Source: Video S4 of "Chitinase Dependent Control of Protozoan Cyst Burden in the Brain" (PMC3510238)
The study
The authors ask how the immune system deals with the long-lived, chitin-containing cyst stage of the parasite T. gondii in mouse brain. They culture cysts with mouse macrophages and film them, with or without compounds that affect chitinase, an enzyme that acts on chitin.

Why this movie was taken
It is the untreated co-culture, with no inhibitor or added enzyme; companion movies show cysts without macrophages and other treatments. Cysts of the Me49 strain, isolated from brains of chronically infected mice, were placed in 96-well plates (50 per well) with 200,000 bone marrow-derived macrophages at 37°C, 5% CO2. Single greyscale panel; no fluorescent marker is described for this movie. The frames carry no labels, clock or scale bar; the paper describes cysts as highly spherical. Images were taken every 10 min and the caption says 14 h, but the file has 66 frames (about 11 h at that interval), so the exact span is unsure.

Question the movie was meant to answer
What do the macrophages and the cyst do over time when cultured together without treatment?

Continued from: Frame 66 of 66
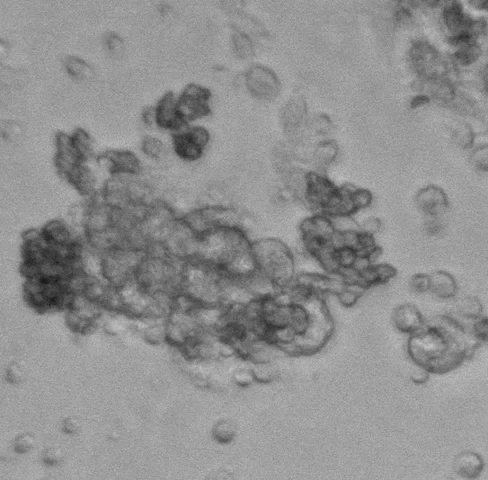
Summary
A *Toxoplasma* cyst shelters bradyzoites behind a glycan-rich wall and is too large for one macrophage to engulf, so any attack needs many cells. Times assume 10-min intervals; if the movie spans 14 h, they lengthen by about 30%.

At the start the cyst was granular and bounded, among mostly rounded cells, many of them probably carried over from the brain rather than macrophages. By about 1.3 h (frame 9), flattened, probably macrophage-like cells seemed to cap it. By 2.7 h (frame 17), a reshaping envelope lifted into a clear pouch around a still sharply bordered core. Neighbouring cells crawled, and clusters joined and left the cyst. The full rim was last clear at frame 34 (5.5 h); by frame 36 (5.8 h) only part of a dark edge remained. By 6.7 h (frame 41) the core was flattened and patchy, and by 7.2 h (frame 44) no single sphere was traceable. Domed, vacuolated-looking cells then filled its place, and a multicellular aggregate persisted to the end (10.8 h). The macrophages probably broke the cyst down through enzymes, traction or both, but no bradyzoite release was recognisable.

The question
The movie answers the question in part. Macrophages, identified by shape and context, surround the cyst, remodel over its surface and gather into an aggregate, while the cyst loses its spherical form and does not regain it. Frame 17 shows the intact core within its covering, frames 34–36 the loss of the full rim, frames 41–44 lasting disorganisation, and frames 53 and 66 the cell aggregate in its place. Structural failure is the best reading, but overlying cells and focus could hide an intact or collapsed wall. Chitinase action, wall lysis and parasite death are not shown here.

The companion movies strengthen the reading, at one cyst each. Without macrophages the cyst stays round and granular throughout. With macrophages plus the chitinase inhibitor allosamidin it is covered and pulled about but ends round, which points to chitinase as well as force. In a second untreated co-culture the sphere gives way to a similar lobed cluster. With labelled cells, macrophages surround the parasite signal, which breaks up among them. With added chitinase, small bodies, probably bradyzoites, spill out visibly; nothing as clear appears here, so release was absent, hidden or rapidly taken up. In mouse brain, phagocytes likewise gather around and within deteriorating cysts and contain bradyzoites, although there cytotoxic T cells begin the damage (PMC7159899).

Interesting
1. The envelope repeatedly lifts from the cyst into a clear pouch (frames 17, 25, 31). It is missing around the cyst without macrophages but present under allosamidin, so it is probably a macrophage covering that does not depend on chitinase. It might concentrate secreted enzymes. Confidence is high for the pouch, moderate for its origin, low for its role. Test with labelled macrophages, a host-membrane dye and a chitinase activity probe.

2. The complete rim is lost within one or two frames after hours of contact (frames 34–36), while a partial edge persists to about frame 42. This could mean gradual weakening followed by local collapse. Distortion alone is not failure: the allosamidin-treated cyst turned lumpy in one frame and then recovered. Confidence is moderate for the lasting change, low for its suddenness, because cells crowd in at that moment. Test with a labelled wall lectin, fluorescent bradyzoites, and z-stacks every minute.

3. Dark rounded bodies lie within a smooth margin and clear crescent at the remnant's exposed end (frames 63–66). They derive from a dark clump that joined the cyst at frame 43, and such clumps also occur without macrophages, so macrophages may be engulfing brain-derived cells, perhaps red blood cells, rather than cyst debris. Confidence is moderate for enclosure, low for identity. Test with a red-cell marker, separately labelled parasites and macrophages, and a pH-sensitive phagocytosis probe.

